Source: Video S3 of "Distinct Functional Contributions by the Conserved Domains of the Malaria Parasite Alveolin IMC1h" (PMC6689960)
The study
The authors use allelic replacement in the rodent malaria parasite Plasmodium berghei to delete one or other of two conserved domains of IMC1h, an alveolin family protein, and examine the shape, tensile strength, motility and infectivity of ookinetes and sporozoites. Ookinetes are the elongated, motile stage that forms from the zygote in the mosquito midgut.

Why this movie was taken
It is a representative time-lapse of an ookinete of the line IMC1hΔ2, which expresses GFP-tagged IMC1h without its carboxy-terminal, non-alveolin domain (domain 2). Companion movies show full-length IMC1h/GFP (S1) and IMC1hΔ1 (S2). Neat ookinete culture was mixed 1:1 with Matrigel and set for 30 min, so other cells from the culture may be in view; the paper does not label them. Single greyscale panel, apparently transmitted light; no fluorescence colour is shown. The motility methods give one image every 10 s for 10 min, matching the 61 frames. No clock or scale bar is seen.

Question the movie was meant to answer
Does the ookinete move through the gel, and if so, how does its position, orientation and path change over time?

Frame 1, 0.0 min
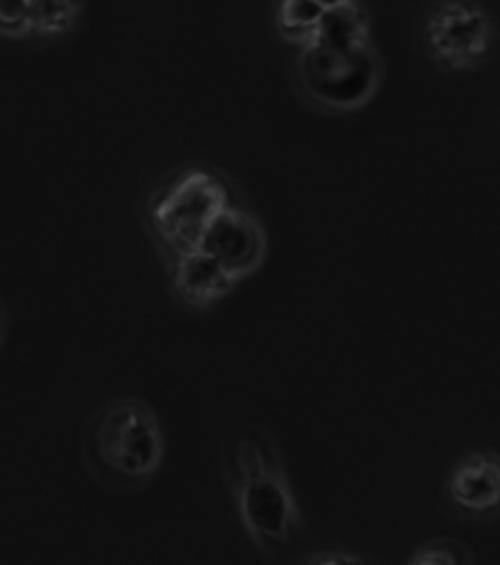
A normal ookinete glides without grossly changing shape. In work on *Plasmodium* generally, an actin-myosin motor beneath its plasma membrane, anchored to the inner membrane complex, drives surface adhesins such as CTRP rearward, so the cell is pushed forward, usually along a left-handed helical path in gel (PMC4286792). Under that complex lies the subpellicular network of alveolins, including IMC1h, which gives the cell its shape and tensile strength. Ookinetes that lack IMC1h altogether still glide, but more slowly and along straighter paths, and they show drastic shape changes and constrictions as they move (PMC3402405). This parasite keeps the alveolin domain but lacks the carboxy-terminal domain 2. The useful comparison is therefore how it moves and whether it keeps its shape, because movement alone would not show that the truncated protein works. Matrigel gives the adhesins something to grip, standing in for the matrix the ookinete meets in the midgut wall.

At the start, the likeliest ookinete is the tapered cell standing apart from the cluster, beyond a lone round cell. It has a wide, dark, granular half and a narrower, paler half, joined by a waist. That outline fits a misshapen ookinete, or a late retort whose zygote body has not been fully absorbed. The rounder cells, single and clustered, are probably blood cells or unconverted parasite stages carried over from the culture, and offer fixed reference points if the gel holds them. A single frame cannot yet show motility or which end leads.

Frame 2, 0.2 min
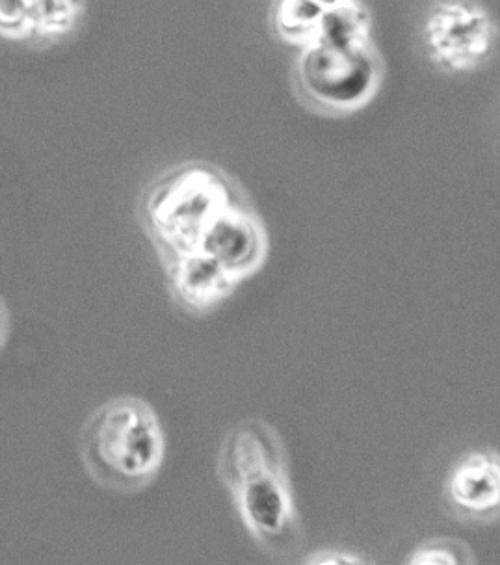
The tapered cell is already gliding, which identifies it as the ookinete. In these 10 s its paler end advances by a little under a tenth of the body length and its dark end draws in by about as much, while the lone round cell and the cluster hold still, so the gel is not drifting. The paler end therefore leads. The image brightens because the exposure changes, but the cell outlines can be compared in both frames. Wild-type ookinetes in Matrigel average about 7 µm per min, or roughly a micrometre in this time (PMC3402405), so a small step is what an active motor should give.

The shape changes along with the position. The front half broadens and the dark rear half becomes smaller, while the waist between them stays almost where it was. Cell contents are probably passing forward through the waist, although a tilt out of the focal plane could alter the two halves as well.

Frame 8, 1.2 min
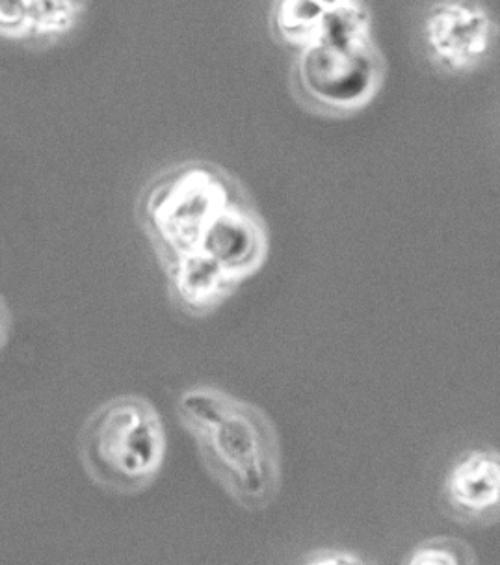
The ookinete glides tip-first and empties its rear lobe through its waist. The dark rear lobe shrinks to a thin tail while the lobe in front of the waist swells to become the widest part, and the waist itself stays nearly in place until about 0.8 min. From about 0.7 min a slim new tip grows out of the swollen middle and points obliquely toward the lone round cell, so the long axis swings by roughly 25 degrees. The tip gains about half a body length in this minute and the rear slightly less, while surrounding cells stay put, so this is active gliding, not gel drift or pivoting alone.

A rigid crescent would keep its outline as it moved. This cell instead changes from two lobes to a slim front, a swollen middle and a thin tail, which resembles the constrictions described in gliding ookinetes without IMC1h (PMC3402405) and suggests a soft or weakened cortex. The dark rear also fades as the tip sharpens, so tilting between focal planes contributes to the appearance.

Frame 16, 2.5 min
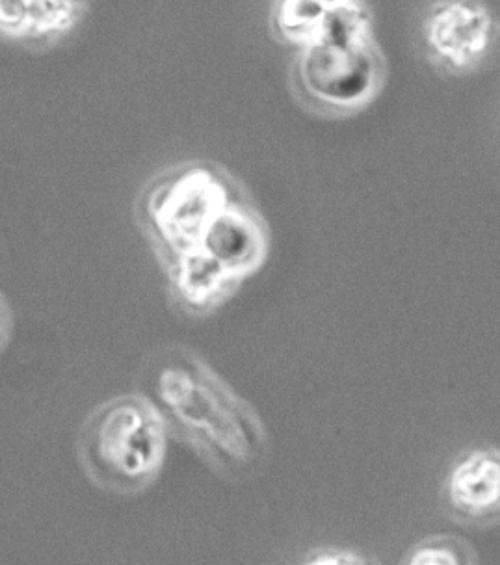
The ookinete repeats the same movement one step further on. The slim front fills into a dark lobe, a second waist stays behind it while the middle lobe drains forward, and by about 1.7 min a small knob has budded at the very tip, marked off by a third narrowing. The rear gains about 0.4 of a body length and the tip only about a quarter, so the cell shortens as it closes up behind.

The tip passes beside the round neighbour without entering it, and the neighbour barely shifts, so the parasite is pulling on the gel, not riding along with it. From about 2.0 min the tip almost stops in projection and turns from a dark point into a bright ring. Some of this pause may be motion in depth, because the front is leaving the focal plane, and the visible displacement then underestimates the speed. The rear keeps advancing throughout, so gliding has not ceased.

The body axis holds nearly steady after about 1.7 min. The cell does not turn over as a rolling crescent would, so these frames give no clear support for a corkscrew path.

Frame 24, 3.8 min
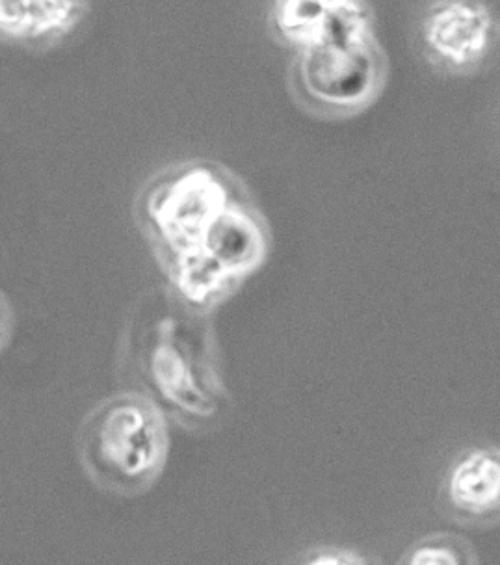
The ookinete rounds the lone neighbour and heads for the central cluster. Front and rear each cover roughly half a body length in 80 s, but not at an even pace: the tip creeps until about 3.3 min and then speeds up. The cells around it stay put, so the motor is generating traction on the gel. Ookinetes lacking IMC1h entirely can do this too (PMC4286792), so the traction does not by itself show that the truncated protein works.

Its course turns away from the neighbour, and the long axis swings back by nearly 30 degrees toward the cluster. The front goes on turning after it clears the neighbour, so deflection is unlikely to be the whole cause.

The body is first short, broad and blurred, with wide fringes showing that much of it lies out of focus. From about 3.5 min a narrow new tip pushes out of the swollen front, with a neck behind it, while the rear trails as a curved tail. This is the third time a slim front has emerged ahead of a wide lobe, which points to repeated deformation more than to one fixed swelling seen from different angles.

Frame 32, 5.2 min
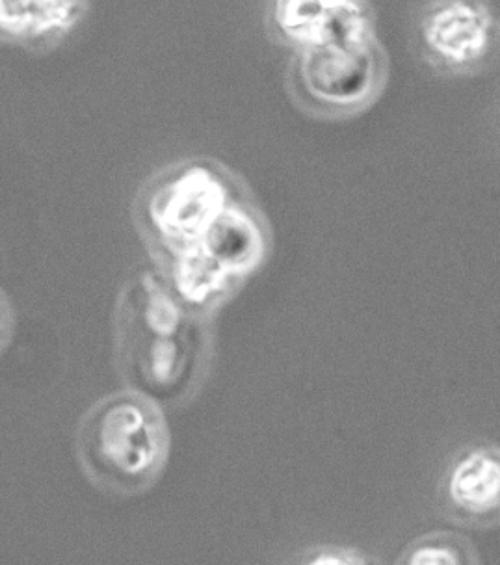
The ookinete passes its body through a very narrow waist as it glides. The waist stays fixed relative to the surrounding cells for about 80 s while the tip advances by nearly half a body length. The front lobe grows from a small knob to the larger half and the rear lobe shrinks toward the waist, as expected if cell contents move forward through a constriction. Considerable constrictions are known in migrating ookinetes, and ookinetes without IMC1h show drastic ones in Matrigel, attributed to lost rigidity (PMC3402405). The full-length companion ookinete keeps a crescent outline, looking two-lobed only briefly when the crescent tilts, so this long-lived waist is probably a sign of a softer cortex. A tight gel pore, or a ring of strong adhesion to the gel, could set where it forms. Rolling of a twisted, flattened body could also give a stationary waist and is not excluded.

The trailing end swings into line early. Progress slows between about 4.3 and 5.0 min, when the two lobes are equally wide, then the tip advances again as a new slim front that veers along the cluster's flank. The slow spell may reflect the widest part of the body being forced through, which is a guess.

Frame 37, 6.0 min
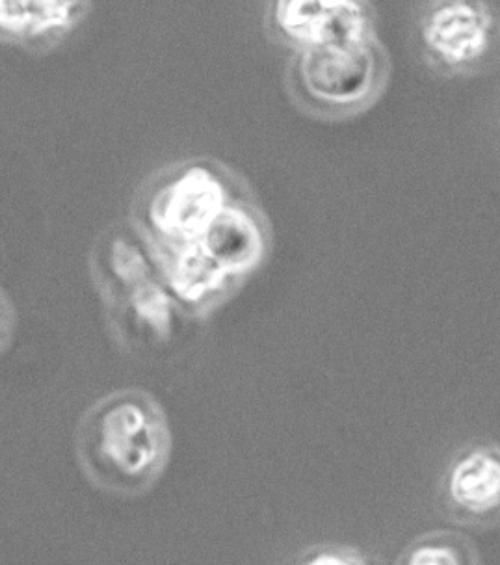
The ookinete threads its rear through the narrow waist and forms another one further forward. Its rear lobe thins to a short tail that draws up to where the old waist lay, while a new waist appears behind the tip, about 0.6 of a body length ahead of the last, and stays nearly in place as the front widens from a slim point into a lobe. The body kinks at this new waist and the front slides along the cluster's flank, turning away instead of pushing the cells aside.

Gliding is brisk until about 5.7 min. The tip then nearly stops while the rear keeps closing up until it slows too, slightly shortening the cell. This resembles the slowdown at the previous waist, so the wide part of the body may again be meeting resistance, though a tilt in depth could also shorten the cell.

Waists that recur at similar spacing fit a soft body that bulges and narrows as it pulls itself along better than a chance series of tight pores. A twisted body screwing along its own track could also space them regularly, but no rolling of the whole cell can be seen here.

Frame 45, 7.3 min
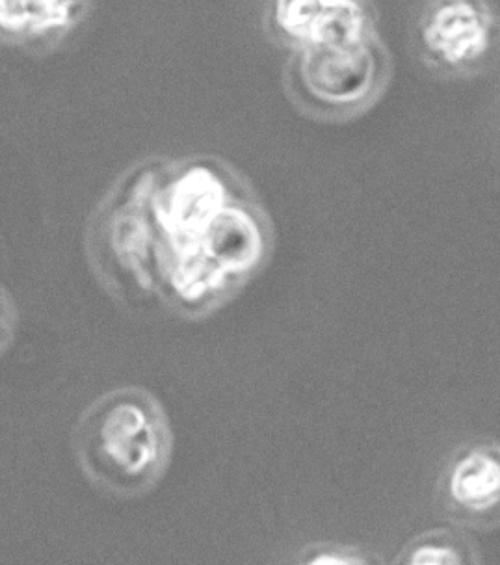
The ookinete recovers from its slowdown and glides on around the cluster. It barely advances until about 6.2 min, then its tip moves steadily, covering roughly half a body length or slightly more by 7.3 min, with the rear following almost as far. The slow spell was therefore temporary.

The passage through the new waist repeats the earlier ones. The rear lobe thins to a short tail while the front lobe becomes the wide middle, and the waist stays nearly fixed until about 6.8 min before creeping forward. A slim new tip then extends beyond the middle, which itself advances less. Each cycle thus has the same order: a thin front extends, fills, and the rear empties into it. A weakened alveolin network that lets the body deform is the likeliest reading, given the constrictions seen when IMC1h is absent, but the frames cannot measure stiffness and a twisted body remains possible.

The front now bends back toward the cluster, opposite to its previous turn, following the cluster's outline. The cluster cells do not visibly move, so they or denser gel around them may guide the parasite, or each new front may simply leave at its own angle.

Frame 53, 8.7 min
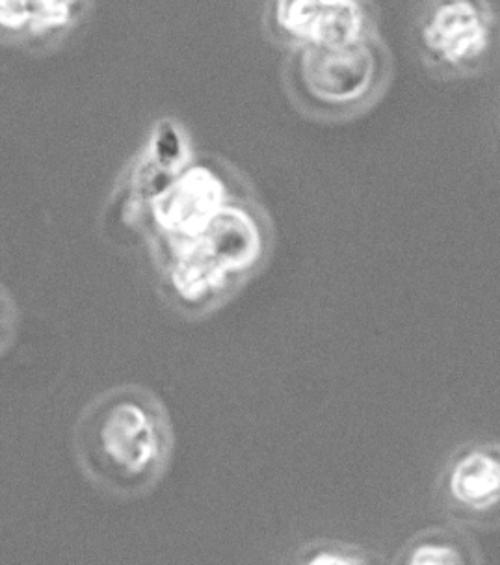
The ookinete slows, then pulls clear of the cluster. Its tip first swells into a broad lobe and barely advances from about 7.7 to 8.3 min, while its rear keeps closing up. Both ends then speed up, and the pointed front emerges past the cluster. Each end has covered a little over half a body length, so the cell has again recovered from a slow spell.

The waist that formed as the last slim front filled stays almost fixed while the rear lobe shrinks behind it to a small knob, repeating the earlier pattern. By 8.5 min a further narrowing separates the dark tip from the lobe behind it.

The front also comes into the focal plane: its hazy lobe sharpens within about 20 s to a dark, granular tip, while the neighbouring cells keep the same focus, so the parasite itself is moving or tilting in depth. Some of the tip's sudden advance may be this motion becoming visible, but the rear's acceleration argues for real gliding.

The long axis has swung by roughly 60 degrees since about 6.5 min, carrying the cell around the cluster's end. Contact with the cluster or with gel around it may have guided this turn, though nothing here shows the cause.

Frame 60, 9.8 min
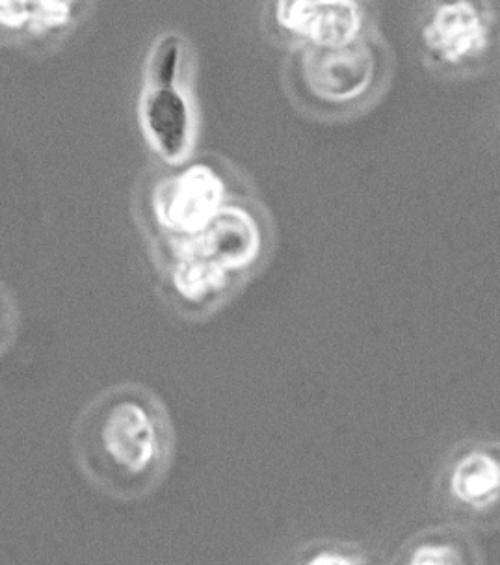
The ookinete leaves the cluster and glides almost straight into open gel. Its tip advances steadily by roughly three-quarters of a body length and its rear by slightly more than half. Its long axis, which had been pointing across its direction of travel, swings back by about 30 degrees into line with it, the opposite way to its turn around the cluster.

The rear lobe empties through the waist beside the cluster by about 9.5 min, and its granular contents merge with the wide, dark middle. Meanwhile a slim front extends and a new neck forms behind it, now with the cell in sharp focus. This makes it clear that the narrowing belongs to the cell body and is not just blur. The neck creeps forward more slowly than the tip. With no cell touching it, neighbours cannot be pinching it, and because it moves it is not held by a pore fixed in the gel. A body that deforms easily explains it best, though a twisted body still could. The rear then nearly pauses as the tip advances, so the cell lengthens, by stretching or by levelling into the focal plane.

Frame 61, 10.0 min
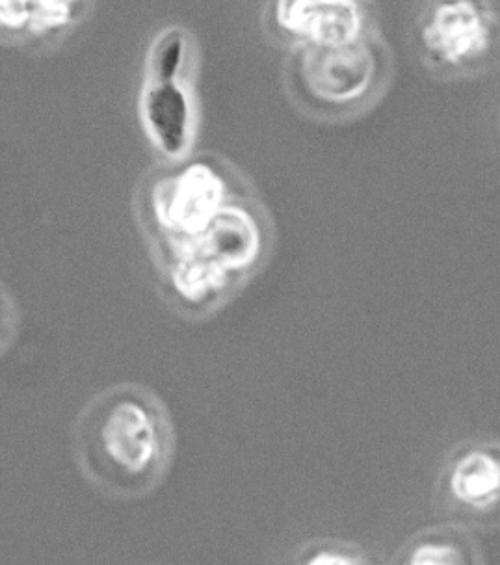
The ookinete is still gliding tip-first into open gel in the final 10 s. Its tip and neck move forward by about five percent of its length while its rear hardly moves and the cluster stays fixed, so the cell is still extending forward. One interval this short cannot show whether it is slowing.

The front lobe thickens slightly into a pointed wedge, probably as contents move forward through the neck, or as the cell rolls. The neck advances by about as much as the tip, so a pore fixed in the gel is not holding it.

Overall, this cell glided through gel along a sinuous path, with temporary slow spells and recoveries, and it was pinched into lobes again and again on the way. Domain 2 of IMC1h is therefore not needed for gliding as such. That does not show the truncated protein is working, because ookinetes without any IMC1h also glide (PMC4286792). The repeated waists resemble that knockout's constrictions more than the steady crescent of the full-length companion, which suggests that cell rigidity is not fully restored. Whether speed, shape or strength is normal requires comparison with many control cells.

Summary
An ookinete glides when, as other work shows, an actin-myosin motor anchored to the inner membrane complex drives surface adhesins rearward. Alveolins such as IMC1h underlie that complex and support cell shape and strength. Here an ookinete with IMC1h lacking domain 2 moved tip-first through Matrigel, covering roughly four body lengths along its path in projection.

It was already gliding in the first 10 s. By 2.5 to 3.8 min it was passing a round neighbour as it moved out of focus. Between 5 and 8.5 min it skirted the central cluster, and from 8.7 min it left the cluster, back in focus, and glided almost straight until 10.0 min. The tip slowed near 2.0–2.5, 4.3–5.0, 5.7–6.2 and 7.7–8.3 min, each time recovering. Throughout, the body was pinched at a series of waists about 0.6 of a body length apart. A slim front extended, filled into a lobe, and the rear emptied into it while the waist stayed nearly still. Other cells shifted little, so gel drift cannot explain its travel.

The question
Yes, this ookinete moves through the gel, and the movie answers that clearly. At 0.0 min it lies beyond the lone round cell, at 2.5 min beside it, at 5.2 min between it and the cluster, at 8.7 min along the cluster's far flank, and at 10.0 min past it. Its orientation does not turn one way only. The long axis swings about 30 degrees toward the lone cell, then about 40 degrees back, about 20 degrees away from the cluster, about 60 degrees around its end, and finally about 30 degrees back into line, giving a sinuous path.

The three-dimensional path is answered only partly. Focus changes show motion or tilting in depth, but no helical turn can be identified, whereas the full-length companion turns its crescent over repeatedly. In other work most wild-type ookinetes move helically, and those lacking IMC1h do not (PMC3402405, PMC4286792). Without a scale bar, absolute speed is unknown. Gliding alone does not show that the truncated protein functions, because IMC1h knockouts also glide, and one cell cannot show whether motility is normal.

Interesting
1. The ookinete narrows repeatedly at waists that stay nearly still while the body passes, including one that held its place for about 80 s. This resembles the constrictions of IMC1h-knockout ookinetes, attributed to lost rigidity, and no lasting waist is seen in the full-length companion. A softer cortex is therefore my favoured cause, with moderate confidence. Tight gel pores are less likely because the spacing is fairly regular and the last neck moves. A twisted, flattened body screwing along its track is not excluded. Fast 3D imaging with beads in the gel, in many full-length, Δ1 and Δ2 cells, would separate them.

2. Slow spells end in renewed advance, with the rear closing up while the tip waits. The clearest, at 4.3–5.0 min, falls when the two lobes are equally wide, so the widest part may be meeting resistance at the waist. I am moderately sure of the slowing, less of the cause, because depth motion could mimic it. Bead-based traction measurements alongside 3D tracking would test this.

3. The axis swings from side to side, and several new fronts leave at an angle to the body behind. The cell may be bending at its waists, being steered by neighbours or denser gel, or following a distorted helix seen in projection. I favour bending at the waists with low confidence; tracking many isolated ookinetes in 3D would decide.

